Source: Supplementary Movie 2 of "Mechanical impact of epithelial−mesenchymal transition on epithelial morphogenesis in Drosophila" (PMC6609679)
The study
The authors switch on the EMT inducer Snail in groups of cells (clones) in the leg imaginal disc, a single-layered epithelium that does not normally undergo EMT there, and film the cells live. They also study mesoderm cells in the embryo.

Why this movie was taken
It follows one clone of Snail-expressing cells in a living leg disc dissected around the start of pupal development. The grey signal is α-catenin-TagRFP, a cell-cell junction protein made only in the Snail-expressing cells, so the surrounding tissue is dark. Top: apical view. Middle: the same view with cells coloured by the authors according to their distance from one reference cell (magenta): yellow, first row of neighbours; green, second; orange, third; blue, fourth. Bottom: sagittal view, with a red line added by the authors to trace the tissue profile. Five frames, no printed clock; the paper gives a 7 min interval for the matching area measurements, so this spacing is likely but unconfirmed. Scale bar 3 µm, from the matching figure.

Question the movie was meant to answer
What happens over time to the apical areas of cells at different distances from the reference cell, and to the tissue profile?

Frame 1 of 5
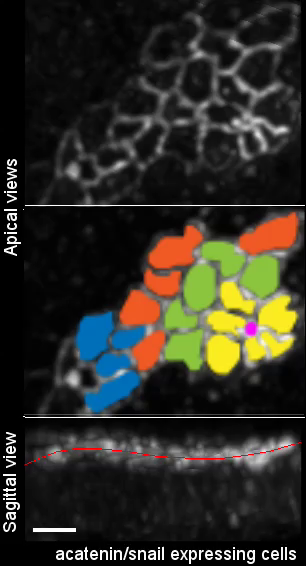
The leg disc epithelium is a single layer of cells joined near their apical surface by adherens junctions, where α-catenin links E-cadherin to the contractile actin-myosin cortex. Each cell's apical area therefore reflects its own contraction and the pull of its neighbours. Here a clone has been made to express Snail, which in other systems weakens epithelial adhesion and promotes EMT. The experiment asks whether a cell changing state in this way also deforms the sheet around it, and how far that effect reaches.

The clone is still a connected epithelium: α-catenin outlines a continuous network of apical contacts, and in sagittal view it is concentrated in a thin apical band. The reference cell, however, already has a tiny apex compared with most of its neighbours. Several first-row cells taper toward it, and α-catenin is brightest where their junctions converge, which probably reflects constriction there, though crowded membranes would also raise the signal. Most second- and third-row cells keep broad apices, while some fourth-row cells are small, so area does not yet grade simply with distance. The tissue profile only undulates gently, with a shallow dip, so one nearly closed apex has not produced a deep fold. Whether the reference cell is pulling its neighbours cannot be judged from one time point.

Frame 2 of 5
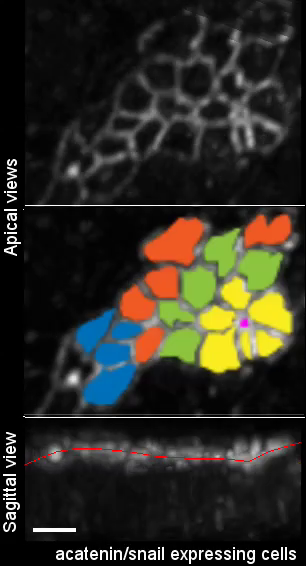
The reference cell is closing its apex further, and the sheet may be starting to bend at that spot: its already tiny apical area more than halves, from about 0.65 to 0.3 µm², and the smooth shallow dip in the traced profile sharpens into a small kink almost directly beneath this cell. The kink is under half a micron deep and the α-catenin band there has hardly descended, so bending is only tentative. Because its first-row neighbours stay attached, their junctions converge on it like spokes, and α-catenin remains concentrated there.

Those neighbours do not respond uniformly. One narrows to a radially elongated sliver, while several others keep broad apices or widen slightly, so the row as a whole loses no area. This fits cells being pulled and rearranged around a contracting point better than a ring that constricts together. Farther rows change shape without a consistent trend in area.

A local kink could reflect a downward pull along the reference cell's apico-basal axis, as described for apoptotic cells in this tissue, which constrict apically first and then pull on the surface through a myosin cable (PMC6658619). Apical constriction alone could also explain it, and no myosin is labelled here to separate the two.

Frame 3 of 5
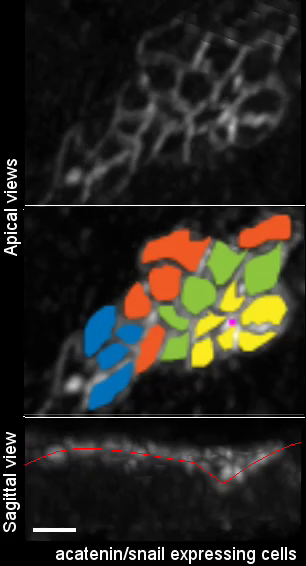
The reference cell's kink is becoming a true fold, and apical narrowing now reaches its immediate neighbours. The lowest point of the profile drops by roughly 1.5 µm and moves with the cell as it shifts toward the bulk of the clone, staying within about 1 µm of it. The reference apex loses a further 40% or so, but from so small an area that this amounts to only about 0.1 µm². So little apical closure can hardly account for the fold alone, which is compatible with a pull along the cell's apico-basal axis, probably helped by neighbours constricting or being drawn inward.

The first row loses about a third of its apical area, but unevenly: the three cells facing the clone lose roughly 40-60%, the large outer cell only slightly, and the earlier sliver widens again, so its narrowing was transient. Two adjoining second-row cells also shrink, one by almost half, while most of the second, third and fourth rows change less or inconsistently. The fold walls now tilt by about 30-35°, which would reduce areas in projection by some 15-20%, so tilt could explain up to about half of the first-row loss but not all of it. α-catenin contacts still converge on the reference cell, so it stays attached.

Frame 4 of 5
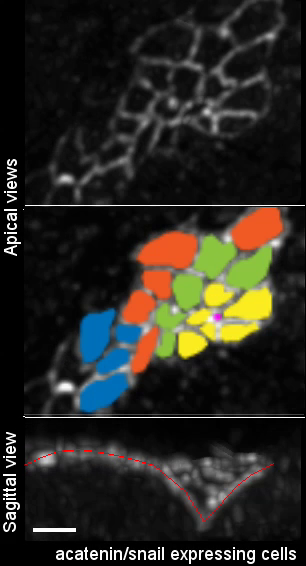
The fold is deepening quickly without a matching collapse of apical areas. Its lowest point drops by about 2.5 µm, more than in the previous interval, so the trough, still within about 1 µm of the reference cell, is roughly twice as deep. That cell's apex does not close further, which strengthens the case for an apico-basal pull, probably transmitted through junctions that still converge on it. Compression or basal changes remain possible, since the force itself is unlabelled.

The clone's outer edge moves inward by about 2 µm while the traced length of the sheet hardly changes, so the epithelium seems to supply the deeper fold mainly by being drawn in, not by stretching overall.

The first row keeps its total area: the two small cells on the clone side shrink, another broadens and rounds up, and the large outer cell tapers toward the reference cell without losing area. Because the walls steepen to about 50°, an unchanged projected area means that some of these apices were probably stretched along the wall. A few second- and third-row cells narrow, while two large fourth-row cells widen by about a fifth or a quarter, so no constriction reaches that far. Continuous α-catenin contacts show that the clone bends as a connected sheet.

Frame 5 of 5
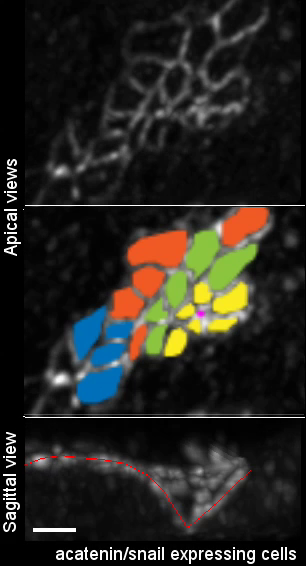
The fold has stopped deepening relative to the surrounding sheet, and the reference cell's neighbours now narrow together. The trough sits slightly lower, but the flanking epithelium has dropped by about as much, so its depth stays near 5 µm and its walls keep nearly the same opening and slope. The reference cell stays near the lowest point, its apex unchanged, and moves closer to the rest of the clone.

All six first-row apices shrink, by about a quarter to a half, and the large outer one loses the most area. Since the walls are not steeper than before, tilt cannot readily explain this loss, which makes real apical narrowing more likely. Two clone-side second-row cells lose about a third, one third-row sliver almost half, and three of four fourth-row cells hold their areas; the fourth shrinks, but its area has fluctuated throughout. The response therefore fades with distance.

First-row narrowing thus came in two steps, an uneven one as the fold began and this collective one after it reached full depth, with none while it deepened fastest. That pattern fits an apico-basal pull from the reference cell followed by neighbour constriction, perhaps mechanically triggered, although in-plane compression could also narrow these apices. α-catenin still links the cells, and none visibly leaves the sheet.

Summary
In this single-layered epithelium, α-catenin-containing junctions join the apices, so one cell's mechanical change can be passed to its neighbours. At the likely but unconfirmed 7 min spacing, the movie spans about 28 min. At the start (frame 1), the reference cell already has a nearly closed apex and the sheet undulates only gently. By about 7 min its apical area has more than halved and the traced profile shows a slight kink there. Between about 7 and 21 min the kink becomes a fold roughly 5 µm deep, fastest from 14 to 21 min, while the reference apex closes a little more and then stays constant. By about 28 min relative depth and wall slope have levelled off, yet all six first-row apices narrow. This pattern favours an apico-basal pull by the reference cell, spread through junctions and followed by neighbour constriction. No myosin is labelled here, so the force is inferred; in the same study's rotating view of a folded Snail clone (Supplementary Movie 1), an elongated myosin II accumulation lies along the apico-basal axis below the fold tip, which fits. The visible clone stays connected, and no cell is seen leaving the sheet.

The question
The movie answers this partly. The reference apex shrinks from about 0.65 to 0.3 µm² by frame 2 and to about 0.2 µm² by frame 3, then holds. The first row keeps its total area to frame 2, loses about a third unevenly in frame 3, holds in frame 4 and loses over a third together in frame 5, ending at about half its starting area. The second row loses about a third, mostly in its clone-side cells; a third-row sliver shrinks; most other third- and fourth-row cells fluctuate with little net trend. Area loss is therefore strongest near the reference cell and fades with distance. The profile passes from a gentle dip (frame 1) to a slight kink (2), a growing fold (3 and 4) and a stable fold (5). The profile answer is clear. The area answer is limited by one clone, five time points and tilt on the fold walls, which may explain up to half of the frame 3 loss but little of the frame 5 loss.

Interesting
First, a persistent bright α-catenin spot marks the clone's far tip, but no comparable fold forms there. It may be a second constricted apex or a junctional aggregate. If it is an apex, constriction alone may not suffice to fold the sheet. The spot is clear, its identity uncertain. Membrane and myosin markers in 3D would test this.

Second, the reference cell and outer clone edge move about 3 µm toward the fourth row as the fold deepens. During the fastest deepening the traced sheet keeps its length, so it is drawn in more than stretched, and it may yield more easily from the outer side. I am moderately sure, since drift and the changing view could contribute. Tracking unlabelled neighbours and laser-cutting either side would test it.

Third, junctions keep converging on the reference cell throughout folding, so Snail may generate force before adhesion is lost. The extra α-catenin near that cell, about 20% above other junctions at first, is gone by frames 4 and 5; this could be junction weakening or just signal lost with depth. Imaging endogenous E-cadherin for longer, with junction or apico-basal myosin ablation, would test whether adhesion transmits the pull.

